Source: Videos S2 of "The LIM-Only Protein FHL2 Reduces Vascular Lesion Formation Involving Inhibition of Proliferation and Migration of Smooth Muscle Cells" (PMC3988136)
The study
The authors ask what the LIM-only protein FHL2 does in vascular smooth muscle cells (SMCs) and in vessel-wall lesions after injury. They compare wild-type and FHL2-deficient (FHL2-KO) mice after carotid artery ligation, and study SMCs cultured from the aortas of these mice.

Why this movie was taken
It is the FHL2-KO half of a pair of in vitro scratch-wound movies; the wild-type movie is separate. Confluent mouse aortic SMCs were serum-starved for 48 h, scratched with a 100 µl pipette tip and stimulated with PDGF (PDGF-BB; 20 ng/ml in the caption, 25 ng/ml in the methods). Mineral oil was layered over the medium to prevent evaporation. Single panel, greyscale transmitted-light images from a live-cell microscope; no fluorescent marker is described for this assay. Images were taken every 10 min, and the assay ran for 48 h after scratching; the exact span of this file is not stated. No clock or scale bar is visible in the frames supplied.

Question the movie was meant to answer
How do SMCs lacking FHL2 behave at the edges of a scratch, and does the cell-free gap change over time under PDGF?

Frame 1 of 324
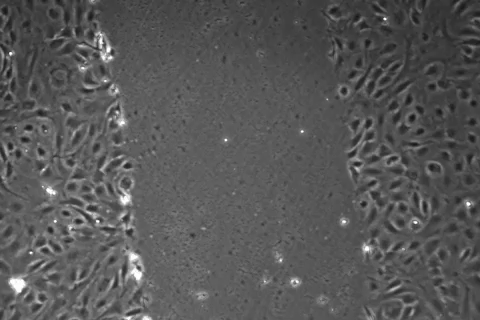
These aortic smooth muscle cells lack FHL2, a LIM-only adaptor that in other work binds integrins and signalling and transcription partners, linking adhesion to gene expression. In a healthy artery SMCs are contractile and rarely divide. After injury, PDGF-BB acting through PDGF receptors drives them toward a motile, proliferative state: Rac- and PI3K-dependent actin assembly pushes out lamellipodia, integrin adhesions give traction, and ERK signalling promotes cell-cycle entry. The scratch removes neighbours and so frees the edge cells to move, while 48 h of starvation should have left most cells quiescent, making PDGF the main added stimulus. The assay asks how the mutant cells respond; any gap closure could combine migration and division.

At this moment the culture looks freshly wounded. Two dense sheets of spindle-shaped to polygonal cells face each other across a wide strip with no spread cells. Margin cells still lie mostly packed against their neighbours, with no obvious broad lamellipodia reaching into the gap. Phase-bright clumps along one margin are probably cells torn and heaped up by the tip, and the few round, refractile bodies in the gap are probably detached cells or debris. One frame cannot show whether the PDGF response has begun.

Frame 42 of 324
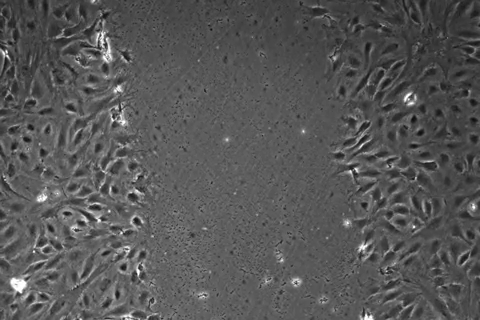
The FHL2-deficient edge cells have begun to polarise and move, but the response is early and patchy. Along the middle of one margin, cells that lay packed along the edge now point tapered processes into the gap. Near the top of that margin, a spread cell has moved out ahead of its neighbours, and the opposite front has advanced by roughly a cell width in places. The gap remains wide, and other stretches of margin have barely moved.

These cells can therefore still protrude and gain traction without FHL2, probably through PDGF-driven actin assembly and new integrin adhesions, though loss of neighbours alone could contribute. Most of the heaped material on the lower part of the clumped margin has gone, leaving flattened cells there; damaged cells may have detached or respread. A newly rounded, bright cell within the opposite sheet could be entering mitosis or dying, so division is not established. Sharper texture after the first frames is largely refocusing, so I judge advance by cell position.

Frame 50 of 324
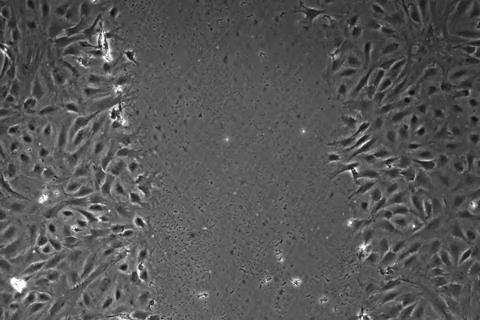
A cell inside the sheet has divided, which settles the doubt over the rounded bright cell in my last note. It drew up into a bright ring, then opened into two dark bodies flanking a bright cleft with radiating retraction fibres, and the pair flattened back into the sheet, all within about 50 minutes. A dying cell would more likely shrink or detach. So FHL2 is not needed for this cell to round, divide and respread. Many frames repeat the one before, so at 10 min per new image this is only about 5 h into the recording. In rat aortic SMCs starved overnight, the S-phase fraction under PDGF is only about 16% at 12 h (PMC3630200), so this cell had probably escaped starvation arrest.

At the margins, migration continues slowly. The leading cell near the top has become star-shaped, with several competing protrusions, suggesting unsettled polarity. Mid-margin cells extend thin processes and advance by less than a cell width. The gap narrows little, and this division, several cells back, adds nothing directly to closure.

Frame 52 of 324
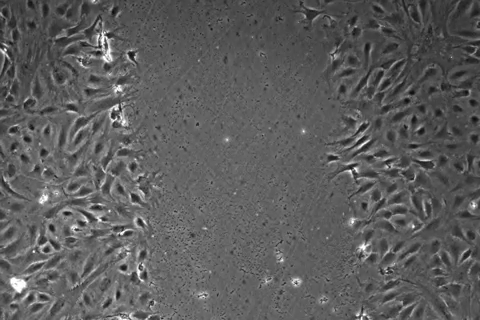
The FHL2-deficient sheets barely change over about 10 minutes, and neither front measurably advances. At the middle of one margin, the slender leading cells keep their processes pointed into the gap, and one or two tips reach very slightly farther while their cell bodies stay almost in place. On the opposite side, a small cell beside the heaped material edges marginally outward. The star-shaped leader still holds several arms, so it has not yet settled on one front.

This fits a slow mesenchymal cycle in which actin-driven protrusion runs ahead of body movement. The body can follow only when new adhesions hold and actomyosin contraction releases the rear, which is probably the slower step here. The interval is too short to say whether losing FHL2 slows it, and the wild-type movie would be needed for that. No further cell clearly rounds up or divides.

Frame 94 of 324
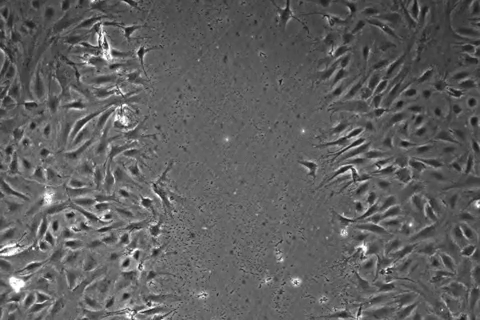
The FHL2-deficient cells have moved from probing to net migration, and both fronts creep into the gap over about 4 h. A small cell at the middle of one margin crawls out, loses contact with its neighbours and ends alone in the open strip, still branched. The star-shaped leader also travels inward and now stretches long, thin arms. On the opposite margin, a flattened edge cell becomes long and branched, while lower neighbours extend processes.

Single cells leaving the sheet suggest loose, mesenchymal movement rather than a tightly coupled advancing front. These cells can evidently complete the cycle of protrusion, adhesion and rear release without FHL2. Branches running partly along the wound suggest that polarity is still poorly aligned, perhaps because PDGF is uniform in the medium and gives no direction, though altered adhesion is possible.

Just behind the star-shaped leader, a cell divides: it contracts into a bright ball with processes still attached, then opens into two dark bodies that move apart and respread. It is a second early division, but a single one, so most of this advance looks migratory. Most of the gap remains open; only the wild-type movie could show whether this pace is abnormal.

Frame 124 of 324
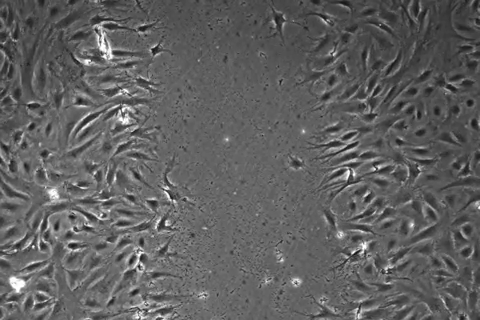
The FHL2-deficient cells are becoming better aligned for closure, as edge cells and some behind them turn their long axes toward the gap. Along the heaped margin, cells that lay along the wound now fan their processes into it, and two cells near its top crawl outward. Over about 3 h both fronts gain only a modest distance. Alignment is therefore better than my last note suggested, probably because open space and crowding behind supply the direction that uniform PDGF cannot.

Isolated cells steer less steadily. The lone cell in the gap first narrows to a spindle and hardly moves, then advances and spreads several short protrusions again, as if repolarising between steps. The star-shaped leader keeps its arms and drifts only slightly inward.

Deep in the heaped sheet, at the edge of the field, an elongated cell rounds into a bright ball and soon opens into dark bodies separated by bright beads. The beads dwindle while the dark bodies flatten, so this is probably a division rather than a death, although one daughter lies partly out of view. It is far from the wound, so this advance still looks mainly migratory.

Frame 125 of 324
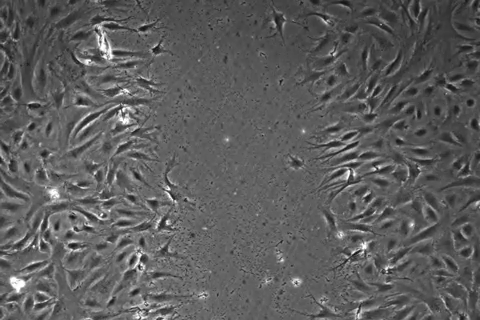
The FHL2-deficient sheets hold essentially the same arrangement over these 10 minutes. Neither front advances measurably, and edge cells keep their long axes turned toward the gap. The lone cell in the open strip and the star-shaped leader stay in place with their arms still extended, and any shifts at the tips are too small to call real extension or retraction. Deeper in the sheet, cells keep their shapes and neighbours, and none clearly rounds up, divides or breaks apart.

That stability suggests that the alignment gained over the previous hours is a lasting polarity rather than a passing fluctuation, probably held by established adhesions and an oriented cytoskeleton. Actin at the tips may still be turning over, but this magnification would not show it. Moving a cell body takes these cells much longer than one frame, so the pause is no evidence of arrest or of a defect caused by losing FHL2.

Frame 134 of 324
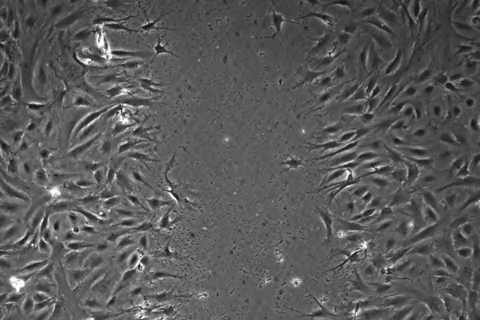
The FHL2-deficient cells spend about 50 minutes mostly remodelling protrusions, with little net travel, so the gap hardly narrows. The lone cell in the open strip keeps its body almost in place but sends a tapered process farther into the gap, while short arms persist around it. The star-shaped leader swings its rear-facing arms rather than advancing. The two cells near the top of the heaped margin lengthen their arms and edge forward slightly. On the opposite side, a lower margin cell draws away from its neighbours and becomes more slender, perhaps the start of another single-cell exit.

Arms that grow and swing while the body stays put suggest that protrusion is not limiting. Stable traction on one side and release on the other probably are, and an isolated cell lacks neighbours to bias that choice. Whether missing FHL2 weakens adhesion turnover cannot be told here. Behind the front, a cell extends a thin curved edge between its neighbours, so motility is not confined to the margin. I see no clear division.

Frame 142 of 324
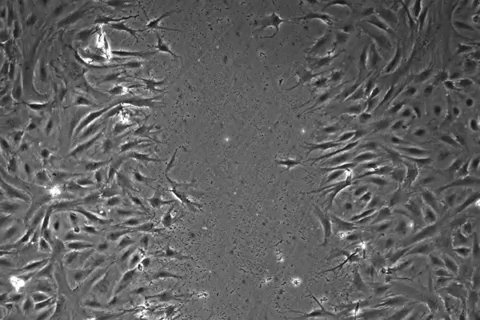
Several leading FHL2-deficient cells turn protrusion into small forward steps over about 50 minutes, while the sheets behind hardly rearrange. The lone cell in the open strip loses most of its short side arms, becomes a spindle with one dominant process toward the gap centre, and shifts its body slightly that way. It can therefore pick an axis without neighbours, probably because Rac-driven actin assembly at one end outcompetes the other arms while contractility suppresses them. This is the same spindle-and-star alternation seen earlier, so the polarity may not last.

At the top of the heaped margin, the two outer cells advance, one with a long oblique process, and a cell behind them also extends toward the gap. Farther down, a branched leader shifts its body inward while keeping a long side arm. The star-shaped leader swaps arms toward the gap with little body travel. The fronts overall gain little, and I see no clear division.

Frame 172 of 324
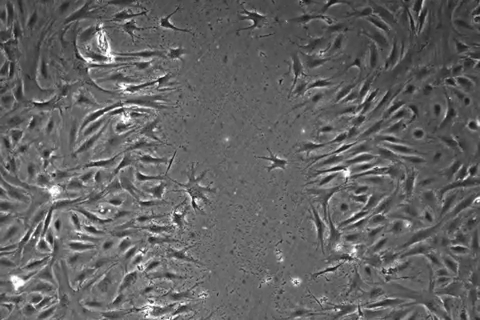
The most advanced FHL2-deficient cells make their clearest net gains since the lone cell left the sheet, and over about 3 h the fronts narrow the gap by roughly a sixth. The star-shaped leader moves its body inward, so its earlier arm-swinging was not a lasting stall. The lone cell steps toward the gap centre as a spindle, then spreads several arms again, supporting alternating polarisation and repolarisation. Opposite, the branched leader advances a little but fans out protrusions on most sides, probably because no single Rac-driven front has won. At the top of the heaped margin, the outermost cell separates from its neighbours, while the one below shortens into a compact, spiky form as it advances.

Alignment is less uniform than I suggested. On the lone cell's side, several margin cells now lie along the wound, two of them beside a large, flat, stationary cell, perhaps guided by its edge. I see no clear division, so this progress still looks mainly migratory.

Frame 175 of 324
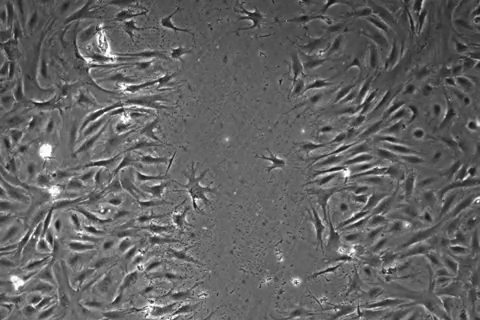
A cell deep in the sheet behind the heaped margin is rounding up, most likely to enter mitosis. It sat as a small, dark, irregular cell, then contracted to a bright-rimmed body with thin processes. Ten minutes later it is a compact, highly refractile ball, with short strands at its base that look like retraction fibres.

In other adherent cells, CDK1 drives this by dismantling focal adhesions while RhoA-dependent actomyosin stiffens the cortex and osmotic pressure swells the cell. Apoptotic contraction could look similar; I see no beading or fragments, but also no chromosome plate or cleft, so division is not established. At about 17 h, mitosis would fit cell-cycle entry after PDGF better than the division at about 5 h did, though still on the early side: in rat aortic SMCs the S-phase fraction is still rising between 12 and 18 h of PDGF (PMC3630200).

The fronts do not measurably advance in these 20 minutes; the lone cell and the star-shaped leader only adjust their arms. Even if this cell divides, it lies too far back to move the margin directly.

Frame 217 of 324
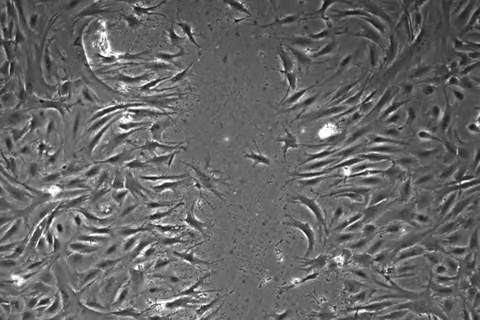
The FHL2-deficient cells keep closing the gap by uneven, individual steps over about 4 h. The lone cell travels inward while still changing arms, and a cell at the margin behind it moves out, star-shaped, with a thin process trailing toward the sheet. Opposite, the branched leader gathers its many arms into a longer, oblique body, probably as one protrusive front gains dominance. The two cells lying along the wound curve and bend their upper ends into the gap, a partial reorientation.

The rounded cell deep in the heaped sheet divides, so my mitotic reading holds. Within about half an hour the ball opens into two dark, spiky bodies with bright clefts between them; one daughter then slides away and flattens, while the other stays compact and spiky for hours, so readhesion is uneven between sisters. Late in the interval a cell close behind the opposite margin contracts into a bright ball and starts to lengthen, probably another mitosis. Deeper there, a round cell draws out a long tail but barely travels, so shape polarity alone does not produce migration. With so few divisions, closure still looks mainly migratory.

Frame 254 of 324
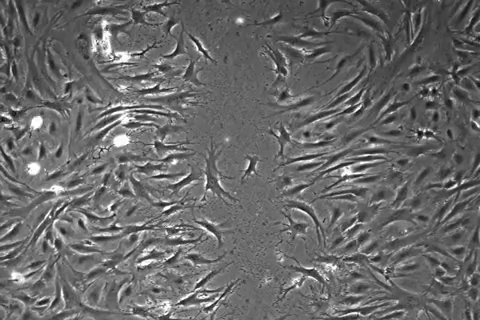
The FHL2-deficient sheets enter a wave of division, while the fronts keep inching together. The bright ball close behind the lone cell's margin opens into two dark bodies that settle as separate cells, and two neighbours deeper in that sheet follow in turn, each rounding and parting into a pair. Later two more cells there go within about 50 minutes from bright balls to dark, lobed, spiky bodies. In the opposite sheet three cells are round now, one with branched strands that resemble retraction fibres, and another at the field edge has just reopened. No chromosome plates are resolved, but repeated pairing argues for mitosis over death, and delayed PDGF-driven cell-cycle entry could explain the timing, about 21 to 25 h into the recording. The daughters of the earlier division in the heaped sheet have both flattened into ordinary-looking cells.

In the gap, the lone cell and the branched leader edge closer, but both turn their long axes along the wound. One curved cell opens into a multi-armed star, again suggesting unstable polarity. Closure at the edges still looks mainly migratory, though division may now add crowding behind.

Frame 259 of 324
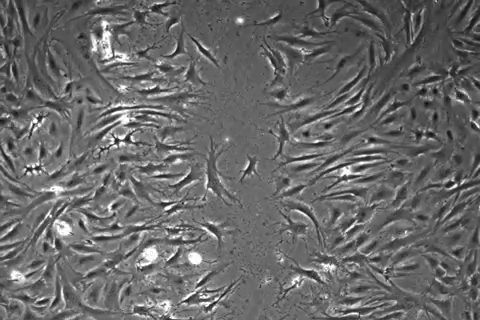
The FHL2-deficient sheets are probably completing one group of divisions and starting another. In about 30 minutes, the three rounded cells behind the heaped margin reopen into dark, lobed bodies, at least two of them apparently paired, with bright clefts and fine spikes. The strands around the first reappear as arms of the respreading cell, so they were probably retraction fibres, which in other cells guide respreading as adhesions re-form. In the opposite sheet, the earlier spiky bodies are flattening, which supports division over late death for this group, though no chromosome plates are resolved.

Three more cells on the heaped side contract into bright balls. One was a spindle close to the gap, so probable mitosis now reaches the margin; rounding temporarily costs that cell its traction, but daughters there could help fill the gap. This clustering fits delayed PDGF-driven cell-cycle entry, without FHL2. The fronts, lone cell and branched leader barely move, so nothing yet shows division speeding closure.

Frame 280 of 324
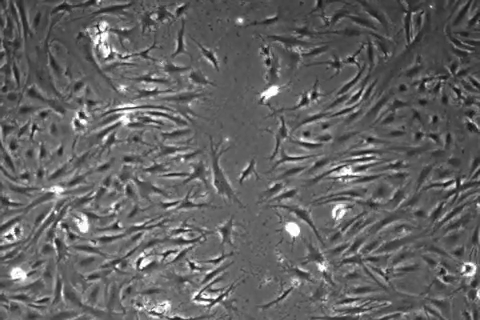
The FHL2-deficient sheets are in a sustained wave of division that now includes edge cells. Over about 2 h, the three balls on the heaped side reopen into dark, spiky bodies and flatten, including the former spindle by the gap, whose apparent daughters respread near the margin. Opposite, several cells repeat the sequence. The clearest rounds up, becomes a bright ball and within about 40 minutes opens into paired dark bodies that separate and spread. Such reproducible pairing makes mitosis much likelier than death, and probably reflects delayed PDGF-driven cell-cycle entry. One deep bright mass never changes, but it has been there since the first frame, so it is probably old debris or dead cells rather than a mitotic cell.

Late in the interval, three cells on the lone cell's margin round up, so mitosis interrupts migration at the front: the uppermost already opens into dark lobes, the next is still bright, and the lowest is apparently the multi-armed star. The lower leader on the heaped side moves inward, while the lone cell and branched leader barely shift. Division now supplies cells at the edge, but the gap narrows only slightly, so its contribution to closure remains unproven.

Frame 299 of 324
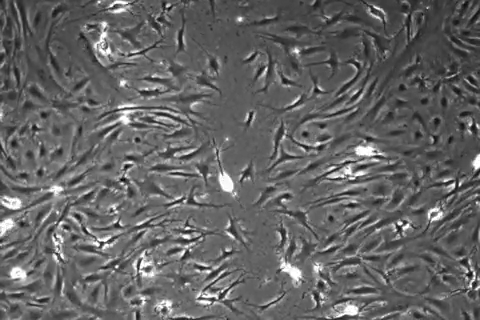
Division among the FHL2-deficient cells now delivers cells directly into the wound. The rounded cell at the upper margin on the lone cell's side opens into dark bodies, and in under an hour a small, apparent daughter sits in the open strip, where it stays for the rest of these 2 h or so. Nearby cells also respread toward the gap. The lower rounded edge cell likewise gives way to slender cells at the margin. This strengthens my earlier, unproven suggestion that division aids closure, although the daughter's placement may combine division with migration.

Proliferation continues deeper, where one cell goes from a bright, round form to a dark, spiky pair in about 40 minutes, so mitotic exit and respreading proceed without FHL2. The branched leader contracts late into a bright body, leaving a long process attached, probably a retraction fibre. It may be entering mitosis, pausing its migration.

The lone cell barely moves. The gap narrows locally but stays open.

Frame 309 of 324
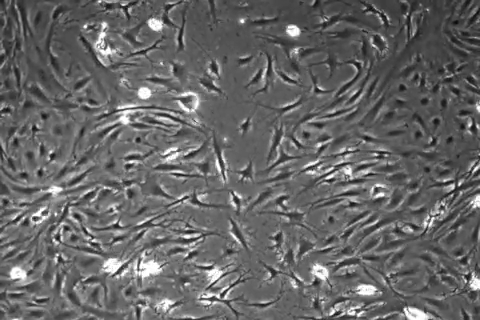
The branched leader divides inside the wound, confirming that its late contraction was entry into mitosis. Its bright body elongates, splits into two along its long axis and separates within about 40 minutes. One daughter lies along the old process and becomes a slender spindle, while the other respreads as a small, spiky cell. The process therefore survived division and was more than a retraction fibre. In other elongated cells, retained adhesions and retraction fibres are thought to help orient the spindle along the former cell axis (PMC7521479), which may explain this lengthwise split along the wound.

On the opposite margin, a bright edge cell also opens into apparent daughters, one extending into the gap. These FHL2-deficient cells can thus finish division and rebuild protrusions where closure occurs, strengthening the case that proliferation helps fill the strip.

Several more cells round up in both sheets, including one at the upper heaped margin, so the wave continues. The lone cell hardly moves. The gap is nearly bridged midway but stays open above and below.

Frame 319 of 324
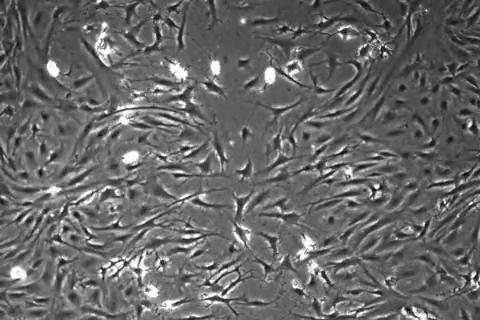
Cells on both sides of the wound keep passing through mitosis, so this last hour or so is dominated by proliferation rather than travel. The cell rounding at the upper heaped margin tightens, opens after about half an hour into two dark, spiky bodies, and respreads by the end, confirming that rounding as mitotic. Behind the opposite margin another ring-shaped cell becomes a ball and reopens on a similar schedule. Such timing suggests that cytokinesis and adhesion reassembly proceed without FHL2, though no wild-type comparison is available here.

Beside the open upper gap, three more cells contract into balls. One had been a slender cell and leaves branched processes attached at both ends, possibly adhesions that will guide respreading; one on the heaped side is just turning spiky, while the others remain round.

Midway, the small cell in the strip becomes larger and branched, strengthening the bridge. Isolated cells above hardly move, and the upper gap stays open, partly because rounded edge cells have suspended protrusion.

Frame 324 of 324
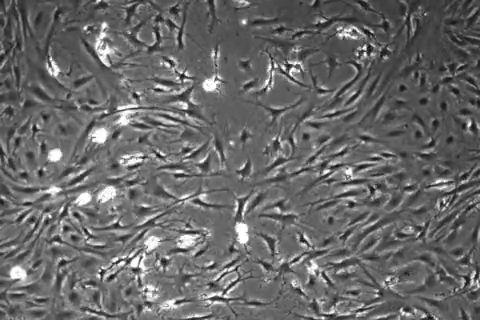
Proliferation still dominates as the recording ends, and one division now takes place inside the bridge across the wound. A spiky cell there rounds into a bright ball, loses its arms, and finally pinches into two lobes along the wound, consistent with cytokinesis.

Around the upper gap, three earlier balls and the ring-shaped cell beside one of them reopen into slender or spiky cells, supporting mitosis. The cell just below one of these balls rounds in turn. On the heaped side several more cells round up, two of them neighbours contracting together, perhaps because starvation and PDGF partly synchronised their cycles.

The fronts hardly move over about 30 minutes. FHL2-deficient SMCs can thus migrate, divide and respread in this wound, nearly bridging it midway but leaving the top open; any abnormality needs the wild-type movie. Many frames repeat the one before, so the recording holds only about 194 different images, or about 32 h at the stated 10 min interval, and ends short of the 48 h assay.

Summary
Aortic smooth muscle cells without FHL2 close a scratch under PDGF in two overlapping phases. Many frames are repeats: the file holds about 194 different images, about 32 h at 10 min each. Migration comes first. By frame 42 (about 4 h), edge cells extend processes into the gap. By frame 94 (about 9 h) a lone cell has left its sheet, and by frame 124 (about 12 h) many margin cells point into the wound. Single cells alternate between star and spindle shapes, probably as Rac-driven protrusions compete and contractility selects one. Each interval's gain is modest, but by frame 172 (about 17 h) the gap is roughly half its starting width.

Division then becomes prominent. A few isolated cells divide early (near frames 45, 72, 99 and 180). A wave starts near frame 219 (about 21 h), reaches the margin by frame 259, and occurs inside the wound by frame 309 (about 31 h), fitting delayed PDGF-driven cell-cycle entry. The gap narrows at a fairly steady pace before and during the wave, with no sign that division speeds it. By frame 324 cells bridge the middle and much of the lower wound, with some open space above.

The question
The movie answers the question clearly for the mutant cells: the gap loses about nine tenths of its width. They polarise, extend processes, crawl out singly or as loosely connected fronts, and later divide at the edge. Frames 1, 124, 172, 280 and 324 show progressive narrowing, from about half the field's width to a partly bridged strip. Frames 299 and 309 show apparent daughters in the wound.

In the companion wild-type movie, with a similar number of different images, the gap narrows by only about a quarter, most cells stay polygonal, and only a handful round up, late. Side by side, the mutant culture closes much faster and divides more. This is one field per genotype, with a wider starting gap in the mutant and no confirmed common scale or interval, so it supports rather than proves an effect of FHL2 loss. Early mutant closure looks mainly migratory; later migration and division cannot be separated. Nothing here shows that PDGF caused it, which needs an unstimulated control.

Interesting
1. Probable mitoses cluster late, roughly 80 candidate roundings in the last 10 h or so, against a handful in the whole wild-type movie. Starvation and PDGF may have partly synchronised the cells, and FHL2 loss may ease cell-cycle entry. Yet in human aortic SMCs, FHL2 knockdown reduced PDGF-induced proliferation and migration (PMC6933399), so the effect may depend on the cells or on how FHL2 is lost. I am fairly sure of the wave, unsure of its cause. Test with FUCCI reporters and EdU in both genotypes, with and without PDGF, and block division to measure its share of closure.

2. The branched leader keeps a long process through mitosis, divides lengthwise, and one daughter respreads along it (frames 299–309). Retained adhesions may orient division and pass on polarity. I am confident of the division, but the mechanism is a guess. Test with tubulin and paxillin reporters on micropatterned lines.

3. The lone cell repeatedly switches between star and spindle and later nearly stalls. Neighbours may stabilise direction, or adhesion turnover may be altered without FHL2. I am confident of the switching, but it is one cell. Test by tracking isolated and edge cells of both genotypes, with FHL2 rescue and focal-adhesion imaging.

